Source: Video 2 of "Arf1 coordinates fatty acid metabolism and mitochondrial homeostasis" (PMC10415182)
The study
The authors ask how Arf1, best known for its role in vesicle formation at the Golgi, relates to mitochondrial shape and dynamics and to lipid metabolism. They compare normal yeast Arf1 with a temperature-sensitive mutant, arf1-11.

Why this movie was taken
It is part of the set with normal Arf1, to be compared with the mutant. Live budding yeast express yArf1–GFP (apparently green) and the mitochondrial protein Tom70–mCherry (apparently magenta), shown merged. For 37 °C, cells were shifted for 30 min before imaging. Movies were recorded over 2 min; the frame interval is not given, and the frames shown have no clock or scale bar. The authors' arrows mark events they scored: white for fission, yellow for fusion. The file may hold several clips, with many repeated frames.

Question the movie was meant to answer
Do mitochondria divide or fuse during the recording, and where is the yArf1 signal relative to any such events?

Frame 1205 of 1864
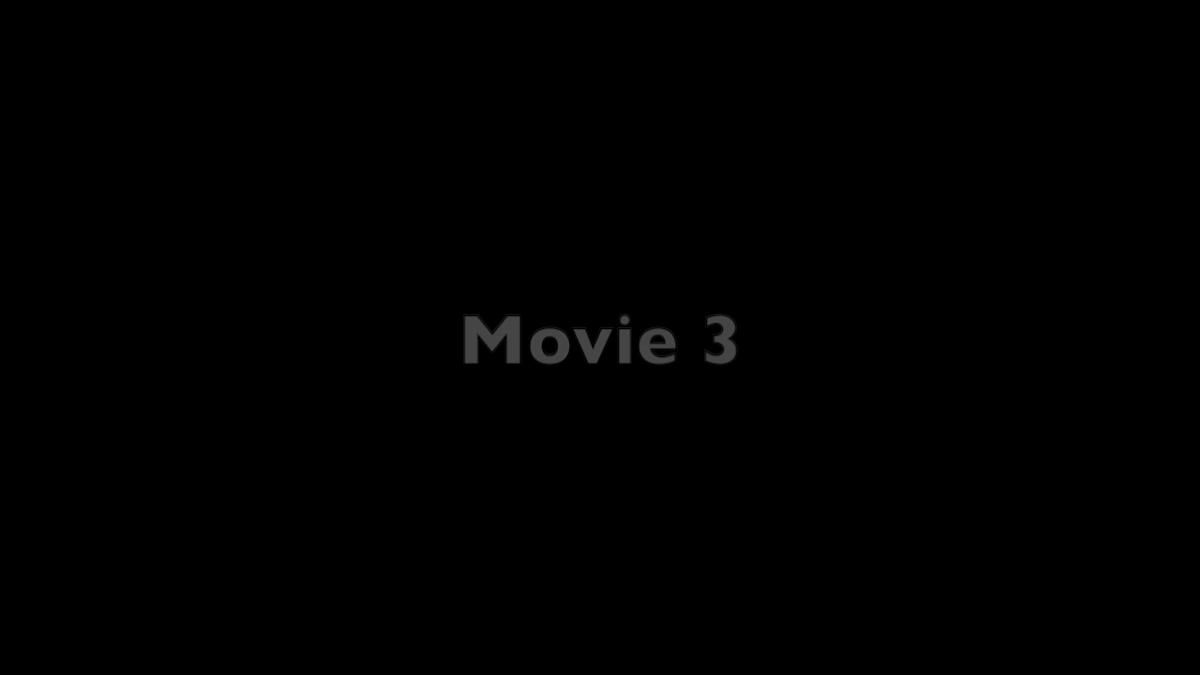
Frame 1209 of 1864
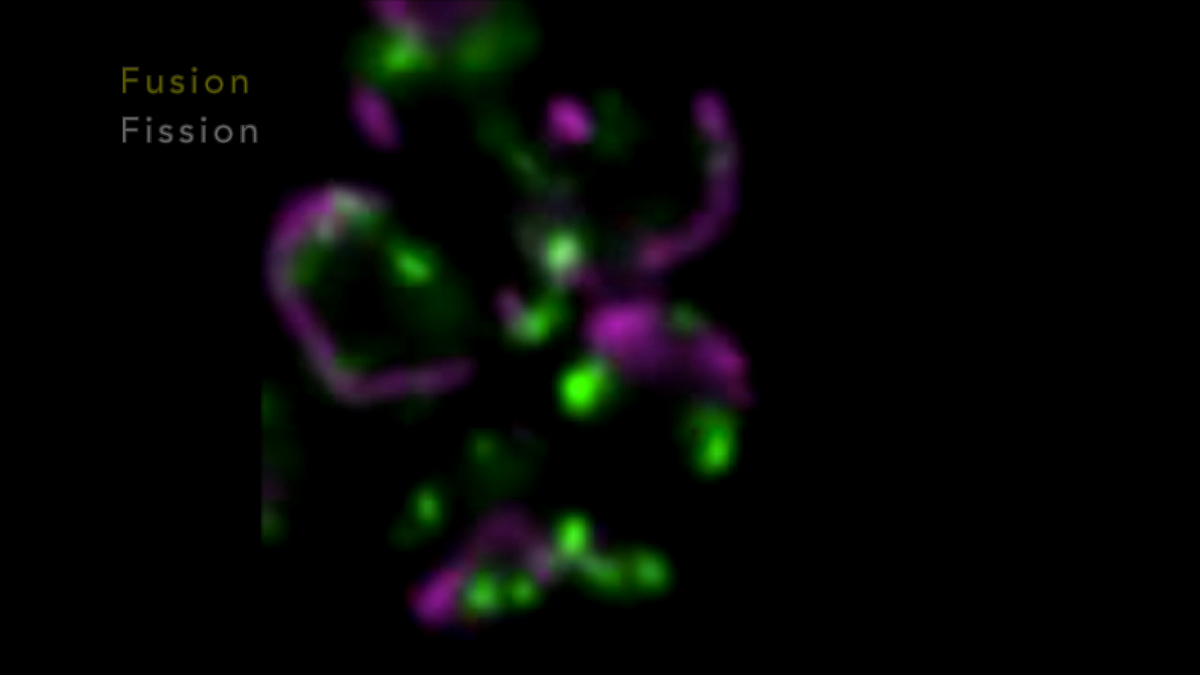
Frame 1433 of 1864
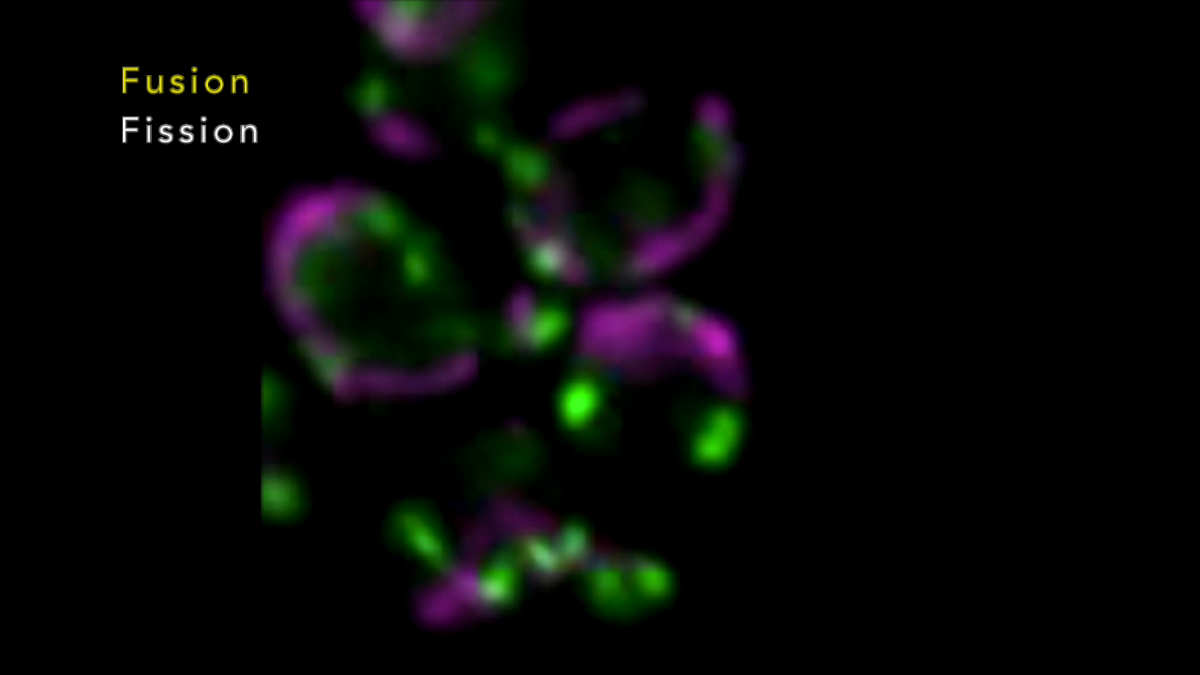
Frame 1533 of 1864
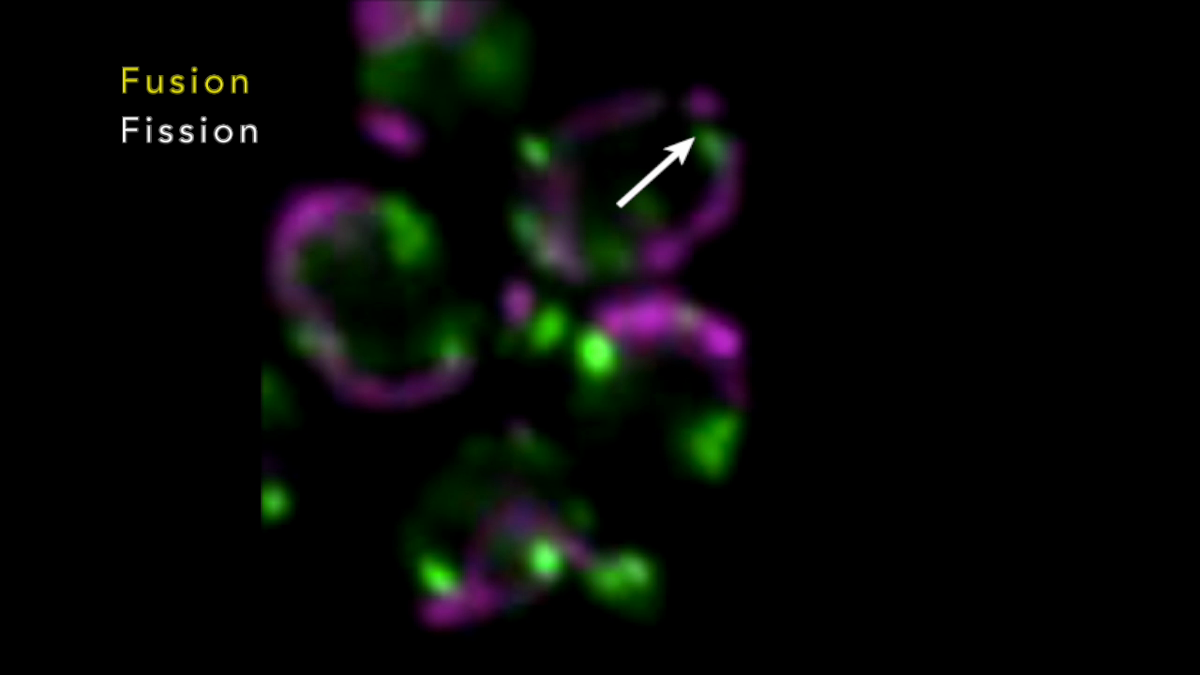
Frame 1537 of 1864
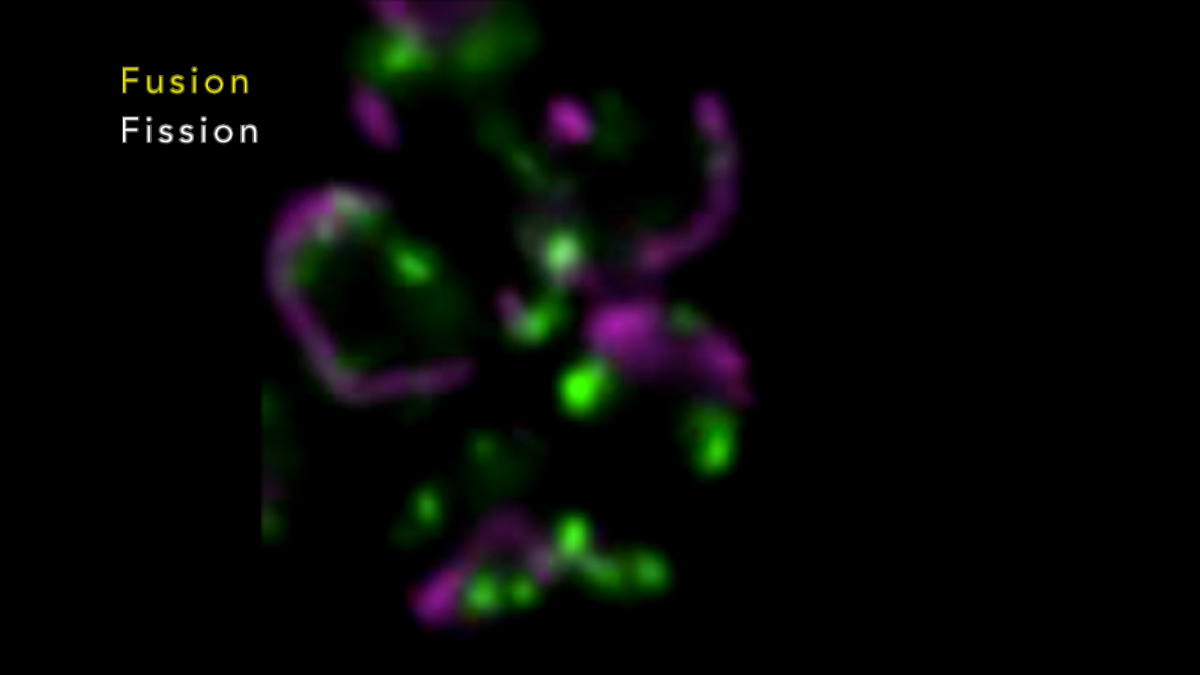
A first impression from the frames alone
One mitochondrial site parts, reconnects and parts again beside a persistent yArf1 pool. Seen: Tom70 below the tip is continuous at 1209-1253, shows a gap by 1304-1354, is bridged again at 1405-1433, and has a gap at 1506-1533. yArf1 stays beside the site throughout and is brightest near the second parting. The authors' arrows score fission, fusion and fission. Inference: the site may be a lasting remodelling hotspot, with Arf1 marking a membrane domain or contact where other machinery decides between cutting and joining. Alternatively the tubule was never fully cut and a thin bridge recovered. Other structures in this clip sharpen late, so focus drift must be excluded.

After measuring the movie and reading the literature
A mitochondrial tip parts, rejoins and parts again
At one spot in one yeast cell, the tip of a mitochondrion appears to separate, rejoin and separate again beside an Arf1 patch; the images cannot show whether it was really cut, and similar parting and rejoining was seen by eye in cells lacking Arf1.

The tests that would settle this, a z-stack, a matrix label and labelled Dnm1 and Fzo1, do not exist in this movie. What follows separates what is seen from what is untested.

Seen, at 1 site in 1 cell: the outer-membrane label Tom70 runs unbroken into a tubule tip, thins to a gap, recovers and thins again. Median valley ratios for the four phases are 0.70, 0.34, 0.77 and 0.22. The shaft of the same tubule stays at 0.57 or above, and the same kind of measure reads about zero in a clear gap in Video 1. Two controls on the left cell failed. The second showing of the clip is a replay, so there is one sequence.

Untested: whether membranes were cut and fused. The tip swings about 13 displayed pixels away whenever the gap opens and dims by a fifth. A tip leaving and returning fits this; so do a stretched thin neck, or tips touching without fusing. Local tilt is also open. No z-stack is mentioned for yeast, another mitochondrion in the cell fades from 141 to 54, and the gap correlates partly with distant structures (rho up to 0.57 in size). Those trends run mainly one way while the gap reverses, and left-cell Tom70 is steady, which disfavours global defocus without excluding tilt.

The Arf1 link is weakest. Arf1 stays beside the site and is brightest at the second parting, but lies to the shaft side of the gap. Its threefold rise follows a clip-wide rise of 1.4 to 1.8-fold. In this clip 39-80% of mitochondrial length has Arf1 within 10-20 pixels, depending on threshold. By eye, parting and joining at one place occurred in 3 of 4 opened movies, including 2 of 2 from arf1-deletion strains; the related Arf2 remains. None of the 4 showed the full four-step sequence. In favour of a link, site Arf1 rises more than elsewhere and begins before the sustained second gap.

The authors' arrows score these events, but Fig. 1, Extended Data Fig. 1 and the text passages read give no repeats at one site and no chance level. Nearest opened paper: fission and fusion cycle at the same ER-defined sites in human cells. Sequential fission then fusion is common in mammalian cells, and yeast constrictions marked by ER contacts last tens of seconds. What remains new is one yeast example next to Arf1, of a known kind of behaviour; a reusable Arf1-marked site is a suggestion only.

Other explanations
1. Local tilt or focus change takes a short segment out of the plane, about 25%. For: the upper-left mitochondrion fades from 141 to 54 and GFP brightens across the clip; the ratio correlates with several distant structures; no z-stack stated. Against: those changes are mainly one-way while the gap reverses (upper-left medians 141, 115, 71, 52 against ratio 0.70, 0.34, 0.77, 0.22); left-cell Tom70 is steady (75, 80, 83, 75).
2. Lasting hotspot where Arf1 marks a domain allowing both cutting and joining, about 6%. Count: 1 of 1 selected site, no unselected sites scored. For: persistent, rising Arf1. Against: high base rate of proximity, clip-wide GFP rise, Arf1 offset from the gap, similar events in 2 of 2 arf1-deletion movies.
3. Display or channel artefact, about 4%. Against: the gap is in the red channel, and rejoining occurs with green still above its starting level (63 against 41).

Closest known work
Nearest opened: PMC9725753 (passages): cycles of fission and fusion occur at the same ER-defined sites carrying Drp1 and Mfn1, citing Abrisch 2020 (not opened). Same: one site for both events. Differs: human cells, ER and machinery labelled. Left as new: one yeast example beside Arf1, with no machinery labelled.
PMC3359327 (passages): fission then fusion was the commonest sequential pair (0.41 in HeLa). Differs: mammalian, 15-20 s intervals, paired by mitochondrion and not by exact site.
PMC3654481 (passages): yeast ERMES-marked constrictions resolve into separate tips in 15-60 s, and persist in gem1 mutants. Differs: no rejoining cycle in the passages read, no Arf1.
PMC10052876 (only the abstract passage returned): SLC25A46 foci mark virtually all fission and fusion events in human cells.
Search openings only: PMC10095118, Golgi PI4P vesicles in mitochondrial division; PMC6244289, Arf1 and GBF1 with Miro in mitochondrial positioning.

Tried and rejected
Replay as a second event: rejected, same images. Channel artefact: unlikely, gap is in red alone. Global focus change as the whole cause: disfavoured, not excluded, since several distant structures correlate with the gap. Arf1 brightening as site-specific: weakened by the clip-wide rise. Arf1 proximity as evidence: weakened by the base rate. Arf1 as necessary: not supported by 2 of 2 deletion movies, by eye. Failed: both left-cell valley controls. Not run: detrended comparison, valley ratio in Videos 6-8, chance rate of repeats at unselected sites. Other videos were not opened.

